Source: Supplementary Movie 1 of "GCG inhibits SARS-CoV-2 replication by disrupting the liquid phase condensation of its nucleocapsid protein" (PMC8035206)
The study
The authors ask whether the SARS-CoV-2 nucleocapsid protein N, an RNA-binding protein involved in viral genome packaging, can undergo liquid-liquid phase separation, and what influences this. They use purified proteins, cultured human cells and infected cells.

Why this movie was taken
It is part of the basic test-tube description of N with RNA. There are no cells. Purified recombinant N fused to mEGFP (20 µM) is combined with Cy5-labelled 60-nt viral RNA (100 ng/µl; a segment of the Nsp1 coding sequence) in a glass-bottom dish. The methods give the usual buffer as 10 mM sodium phosphate, 150 mM NaCl, pH 6.5. Single panel, two channels overlaid; the colours are not stated, but presumably green is N-mEGFP and red is Cy5-RNA, so yellow is overlap. The printed clock, read as h:min:s, runs from 0 to about 32 min over 33 frames, about 1 min apart. No scale bar is visible in the frames supplied.

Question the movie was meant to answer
How are N protein and RNA distributed when they are together, and does this change over time?

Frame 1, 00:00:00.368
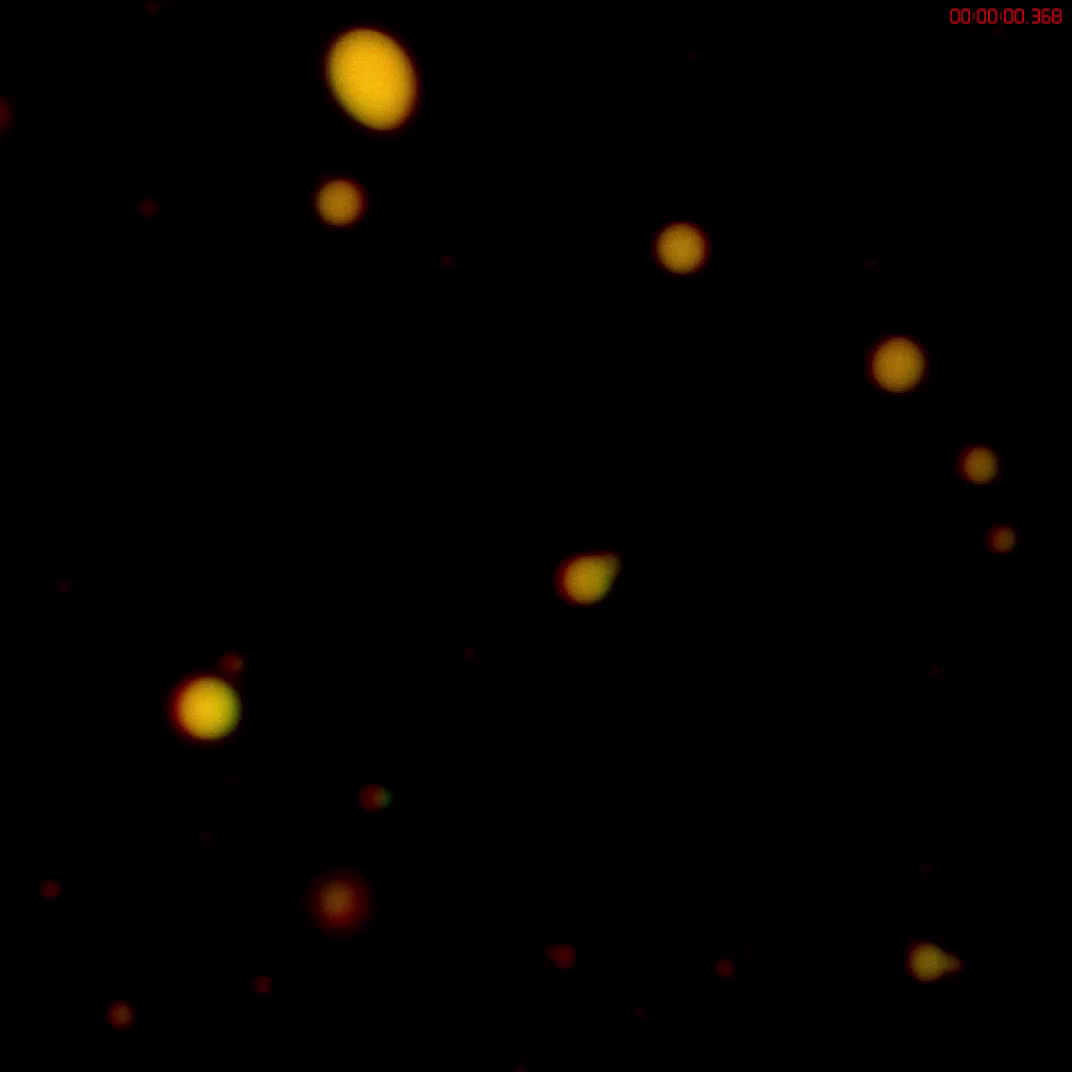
The system has two parts: N, whose two folded domains bind RNA and pair N into dimers, with flexible, positively charged stretches between and around them, and a short viral RNA carrying negative phosphates. From other work, each N dimer can hold several RNAs and each RNA can touch several N molecules, so weak, multivalent, largely electrostatic contacts can build a network that separates from solution as a dense liquid. In infection, such condensation is proposed to help gather and package the genome. Here, with about 20 µM N and 5 µM RNA and no cells, the experiment asks whether the two components suffice, and how their condensates evolve.

N and RNA have already demixed by clock zero, so nucleation preceded the recording. N-mEGFP and Cy5-RNA coincide throughout the larger bodies, while the surrounding solution looks dark by comparison. Most condensates are round, as surface tension would make a liquid. The largest is oval and two others carry a small bud, probably fusions still relaxing, although sticking or wetting of the glass could look similar until motion is seen. The RNA-rich fringes, often one-sided, probably reflect drift between channels or focus mismatch rather than an RNA shell, and the faint, RNA-dominated small spots may be out-of-focus droplets.

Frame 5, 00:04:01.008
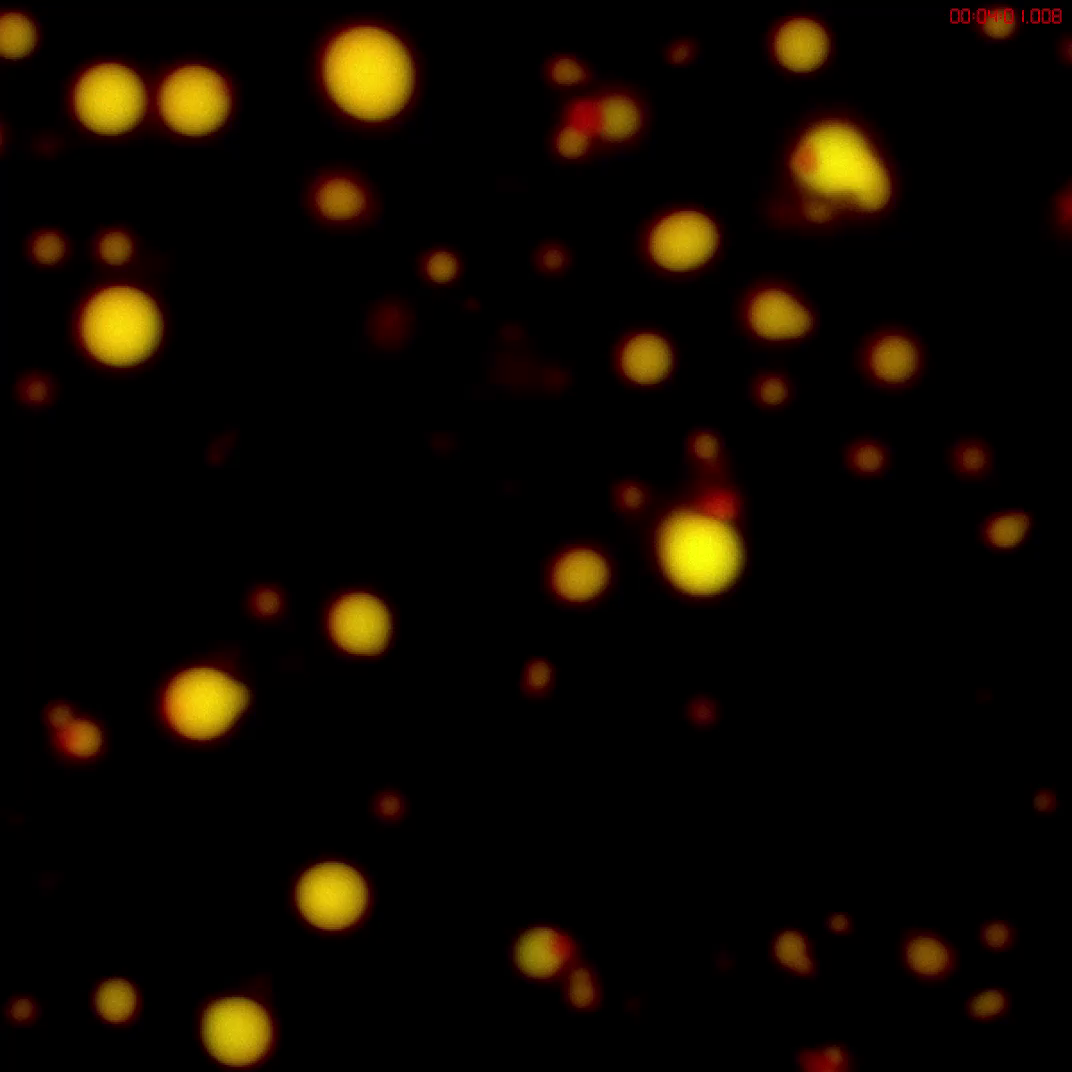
N-RNA condensates are accumulating on the imaged surface and coarsening by coalescence. New droplets, some already large, appear between existing ones. Two first appear as blurred glows and sharpen within a minute, so they are probably dense droplets settling from the solution above rather than nucleating here. An isolated droplet on the right hardly grows, which points to arrival and merging as the main route.

The fusions are now clear: near the upper right, a neighbouring pair joined through a neck by about 2 min and became an oval by 3 min. The early buds were absorbed and the largest oval is rounder, supporting relaxing fusions over fixed clumps. Rounding over minutes suggests a viscous liquid, perhaps slowed by contact with the glass.

N and RNA still coincide in most condensates. The exceptions are a few small patches that carry the RNA dye but almost no N. One came down as a blurred, nearly N-free glow at 2–3 min and sharpened beside N-RNA droplets by 4 min; others arrived together with large condensates. Motion between channel exposures would not give a glow without N in two successive frames, so these are more likely N-poor RNA aggregates or fluorescent contaminants.

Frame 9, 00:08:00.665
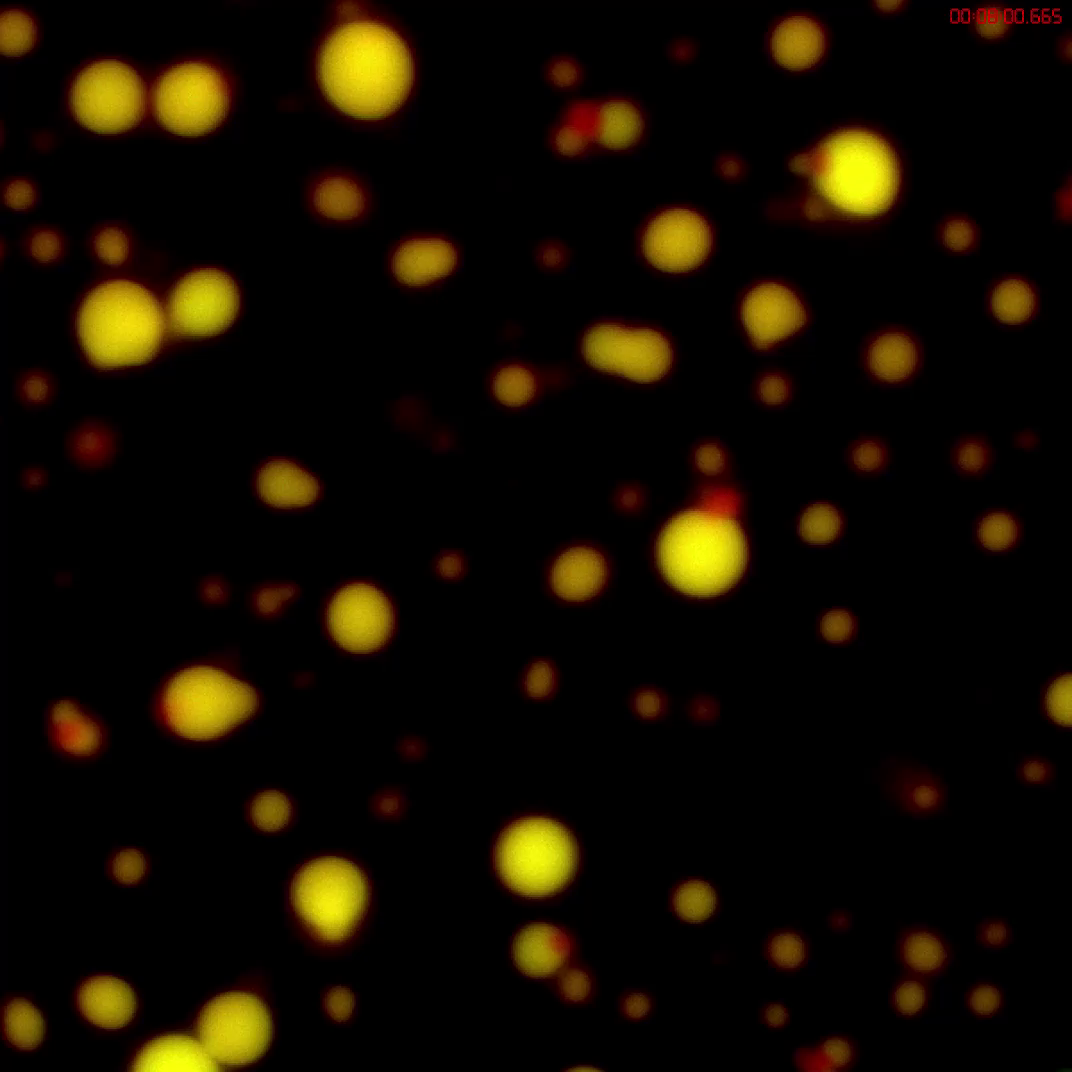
N-RNA condensates are still coarsening by delivery and fusion. Many more droplets now lie on the imaged plane, including a large, already round one that appeared near the bottom between about 6 and 7 min. Isolated neighbours scarcely change size, so exchange of molecules through solution probably contributes little.

Fusion is liquid-like but slow. The lobed condensate at upper right rounded over about four minutes, and a droplet that joined a central neighbour near 6 min has gone from a thin neck to a shallow waist. Contact does not always lead straight to fusion: a large droplet at the lower edge has abutted its neighbour since about 5 min with the boundary still visible, although N signal across it has risen from under half to about four-fifths of the smaller droplet's. A slowly draining film or contact at different heights could explain this.

N and RNA still overlap throughout most droplets. Several N-poor patches have stayed beside the same droplets for four minutes. Their RNA-dye signal is no stronger than that of the condensates they touch, so missing N, rather than extra RNA, sets them apart. They may be RNA aggregates that exclude N, or fluorescent contaminants.

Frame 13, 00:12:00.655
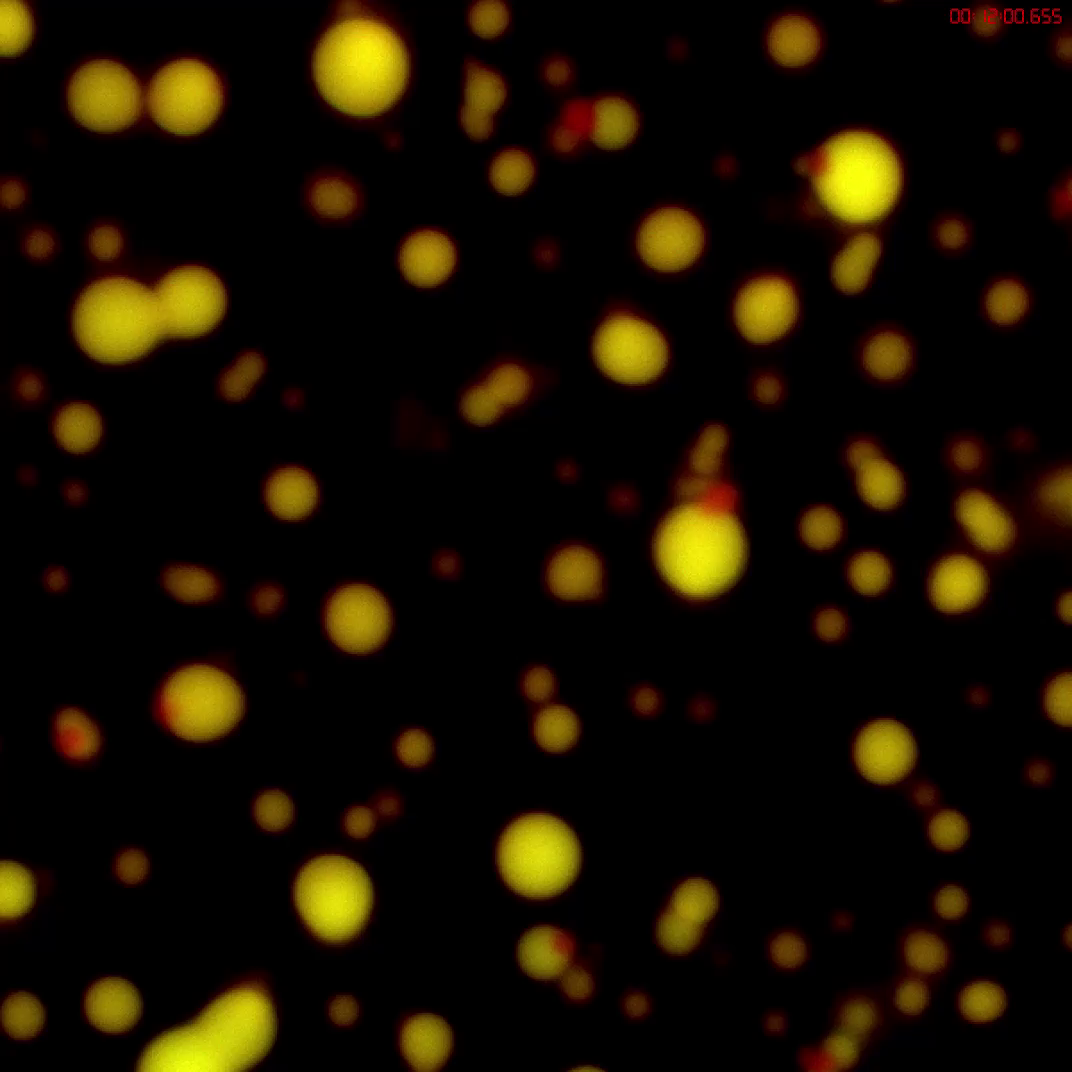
N-RNA droplets are still arriving faster than fusion removes them, and the fusions in progress are completing as a viscous liquid would. Two blurred glows at 8 min, one at left and one at lower right, gave way within a minute to sharp droplets close by, strengthening the settling explanation. Some arrivals appear as doublets, so droplets probably also meet in suspension. Long-standing isolated droplets still barely grow.

The lower-edge pair answers the earlier puzzle: after three to four minutes in contact, its boundary gave way between 8 and 9 min, and a broad bridge now joins the two. The barrier was therefore temporary, consistent with a slowly draining film. A large pair at left has also opened a neck, while the central waisted condensate is almost round about six minutes after joining.

A droplet landing near the lower centre briefly showed N and RNA offset, then overlapped once still, as expected for motion between exposures. The N-poor patches behave differently: they stay put and do not mix in. At far left, two small droplets have flowed together around one, leaving an N-poor hollow, as a liquid would around a more solid body.

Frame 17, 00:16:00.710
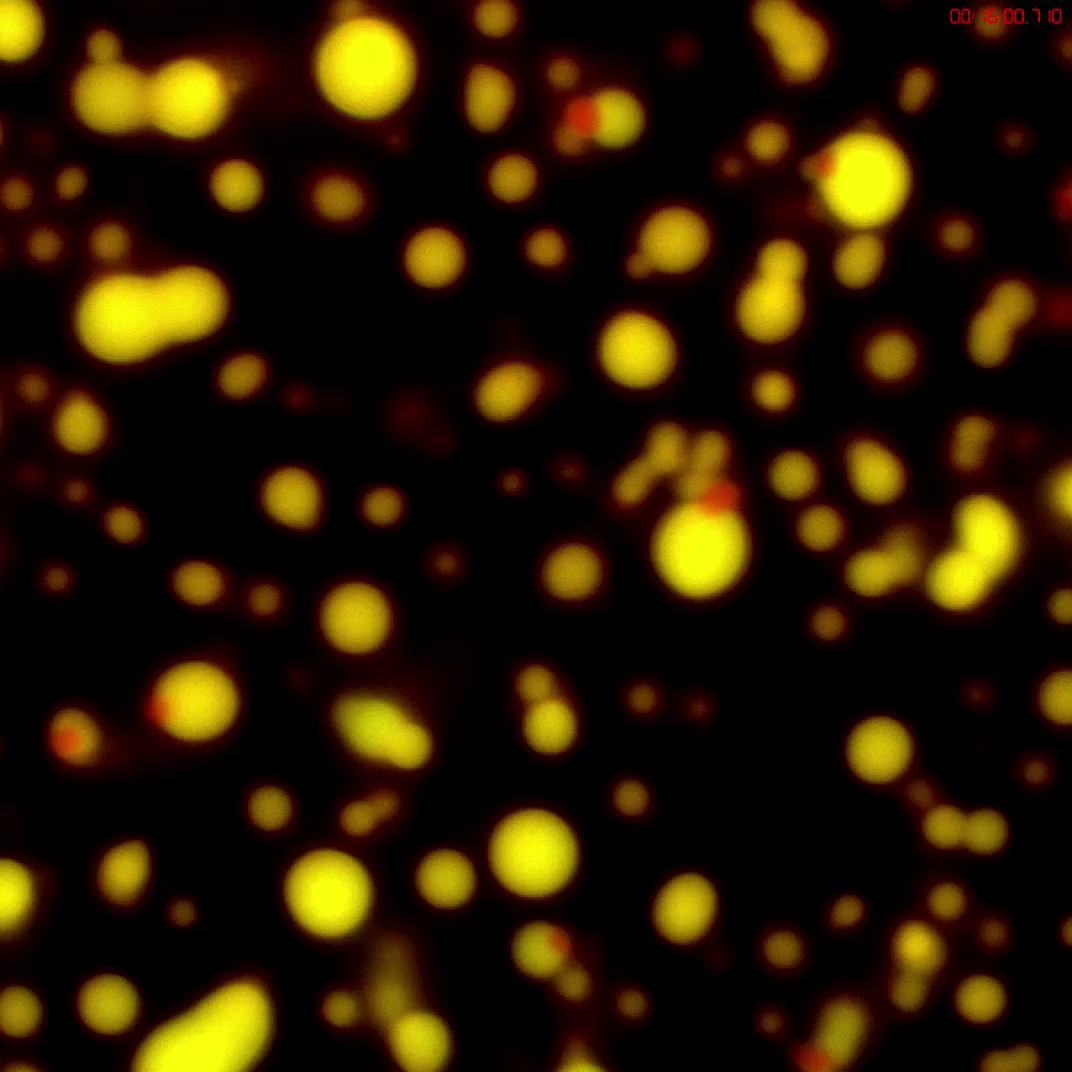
N-RNA condensates keep coarsening, and larger joined bodies round up much more slowly. Over these four minutes a small central doublet closed from about 2.1 to 1.35 times as long as wide, while a pair at left, roughly twice its radius, went only from 2.2 to 1.9 and still has a waist. Surface tension working against viscosity should slow rounding in proportion to size, but here it is about fourfold slower. Grip on the glass or a thicker interior may add drag, although unequal partners and bright signal make this comparison rough. The lower-edge pair has nearly lost its waist, and the touching upper-left pair now shares a neck.

Supply from above continues, sometimes directly onto settled droplets: a small droplet right of centre abruptly enlarged and brightened by 15 min. Not every arrival settles within a minute, however. Two glows beside droplets at lower left have stayed blurred since 13 min, so these condensates are probably perched above the focal plane, held by their neighbours.

Isolated droplets across the field brightened together, by roughly 20–40% in N and 15–30% in RNA. A simultaneous change is more likely focus or detection than denser packing. N-poor patches remain unmixed.

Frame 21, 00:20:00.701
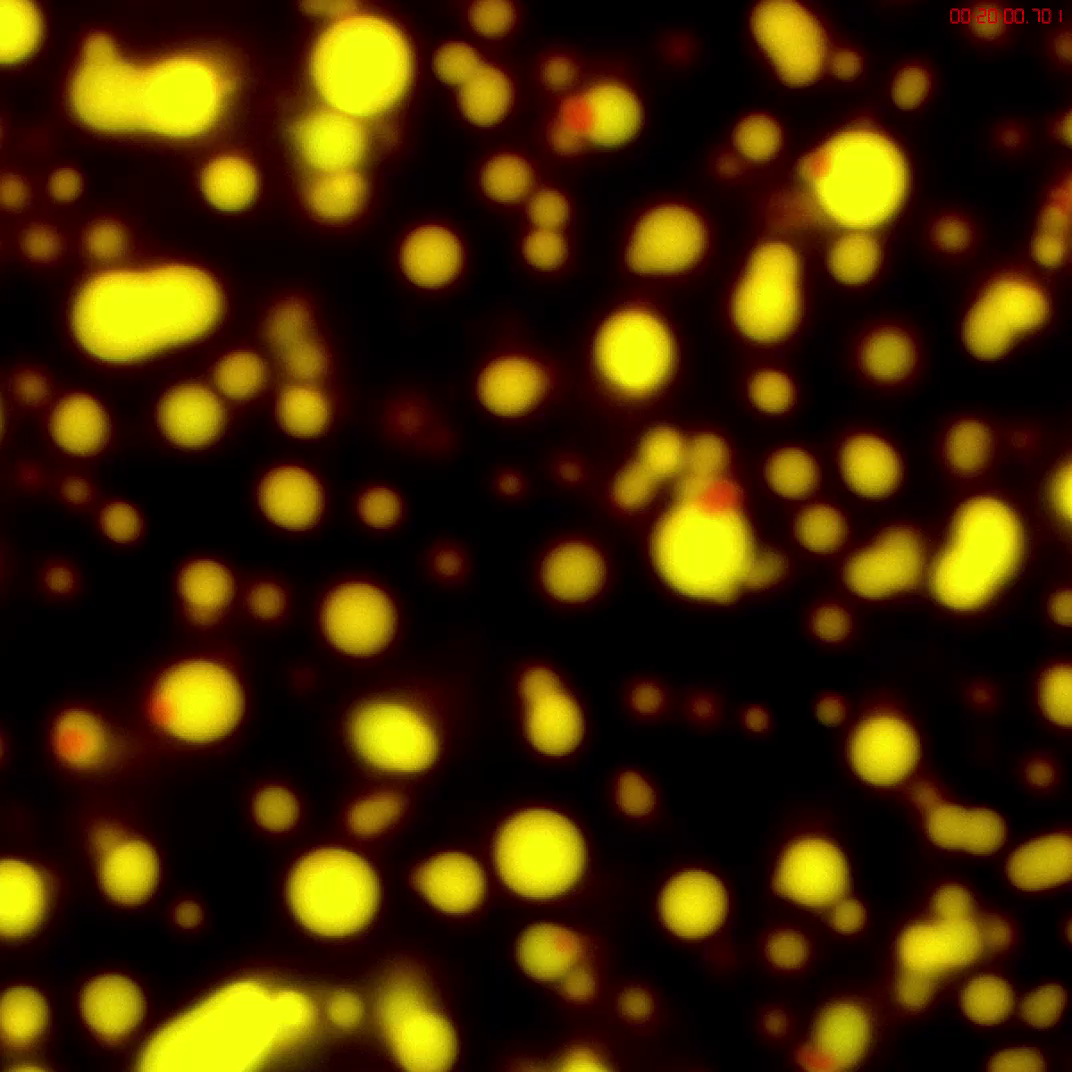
N-RNA condensates are still being delivered from above, often as clusters. In the last minute, a large droplet settled between the biggest condensate at the top and its lower neighbour, while a blurred chain settled onto a droplet left of centre. Such groups suggest that droplets meet and stick in suspension, then settle together.

Fusion continues to smooth earlier contacts. The large right-hand pair has lost its sharp cleft, and the touching pair at lower right now shares a broad bridge. One perched condensate at lower left has merged with its neighbour into an oval, and the other now joins its partner more broadly, supporting the idea that they were held above focus.

Size does not explain every delay: the small droplets around the central N-poor patch remain lobed after four minutes, as does a droplet touching the large condensate at upper right. Slow film drainage or poor contact may hold them apart; local stiffening is possible but untested here. The N-poor patches remain distinct, and the far-left droplet now surrounds its patch as a ring of N around a darker core.

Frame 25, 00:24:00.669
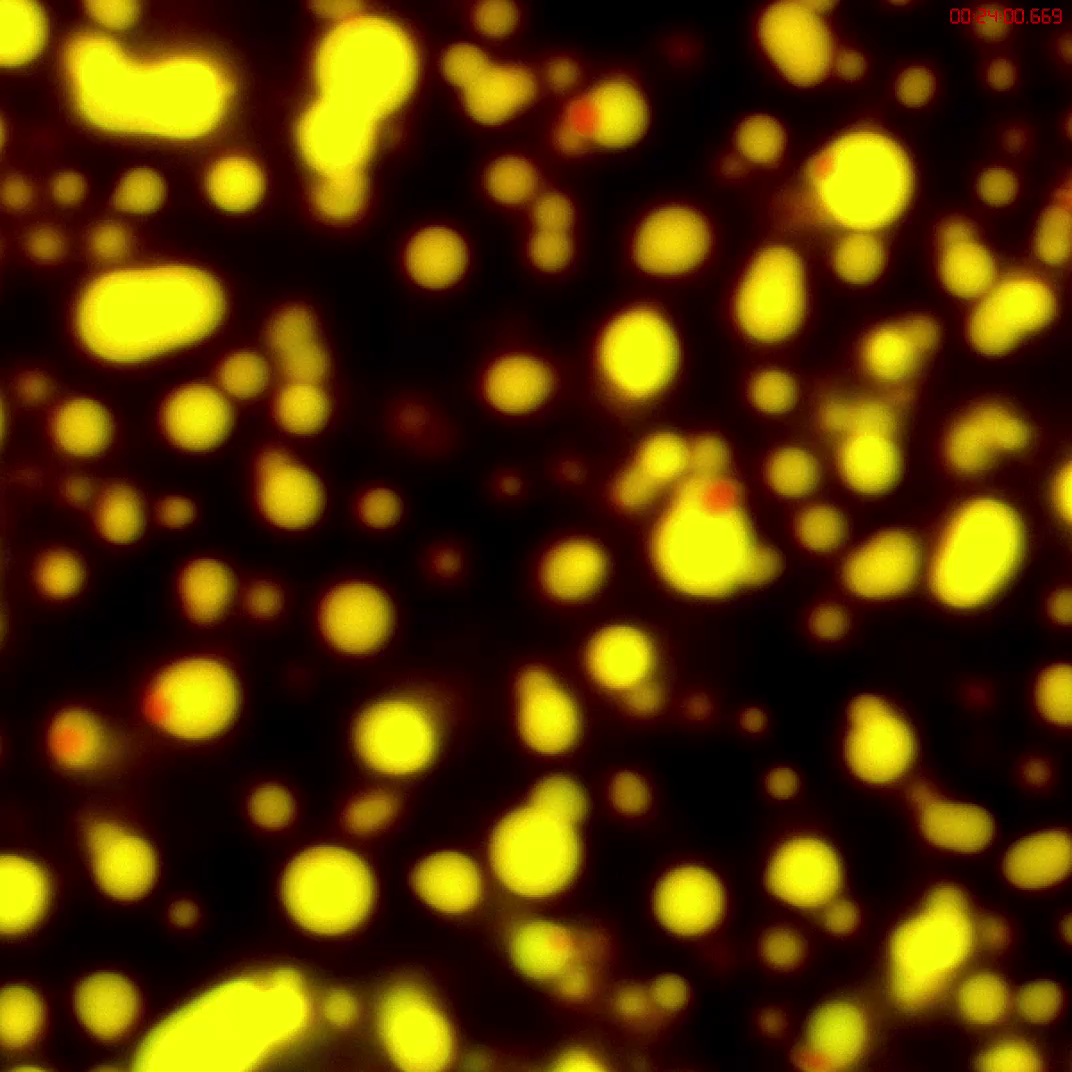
N-RNA condensates now separate two steps of coalescence: opening a neck, which is unpredictable, and rounding up afterwards, which is slow. The big droplet that landed below the largest top condensate joined it within about a minute and now shares a broad bridge, while a much smaller central pair and the droplet touching the upper-right condensate keep distinct boundaries. Size therefore does not set when fusion starts; film drainage or contact height probably matters more. Once joined, the contents flow: the large pairs at left and right have lost their waists, and the lower-right doublet has become an oval. The joined upper-left pair gained a third droplet at one end between 20 and 21 min, which left it bent.

Supply continues: a cluster reached a right-hand droplet by 21 min and its upper part remains blurred, probably perched above focus, and a large droplet appeared near the centre by 22 min. Isolated droplets still barely grow. N and RNA overlap in most droplets, though saturated signal could hide changes in their ratio. The central N-poor patch stays distinct even as a neighbouring lobe merges more broadly beside it, again suggesting a less fluid body.

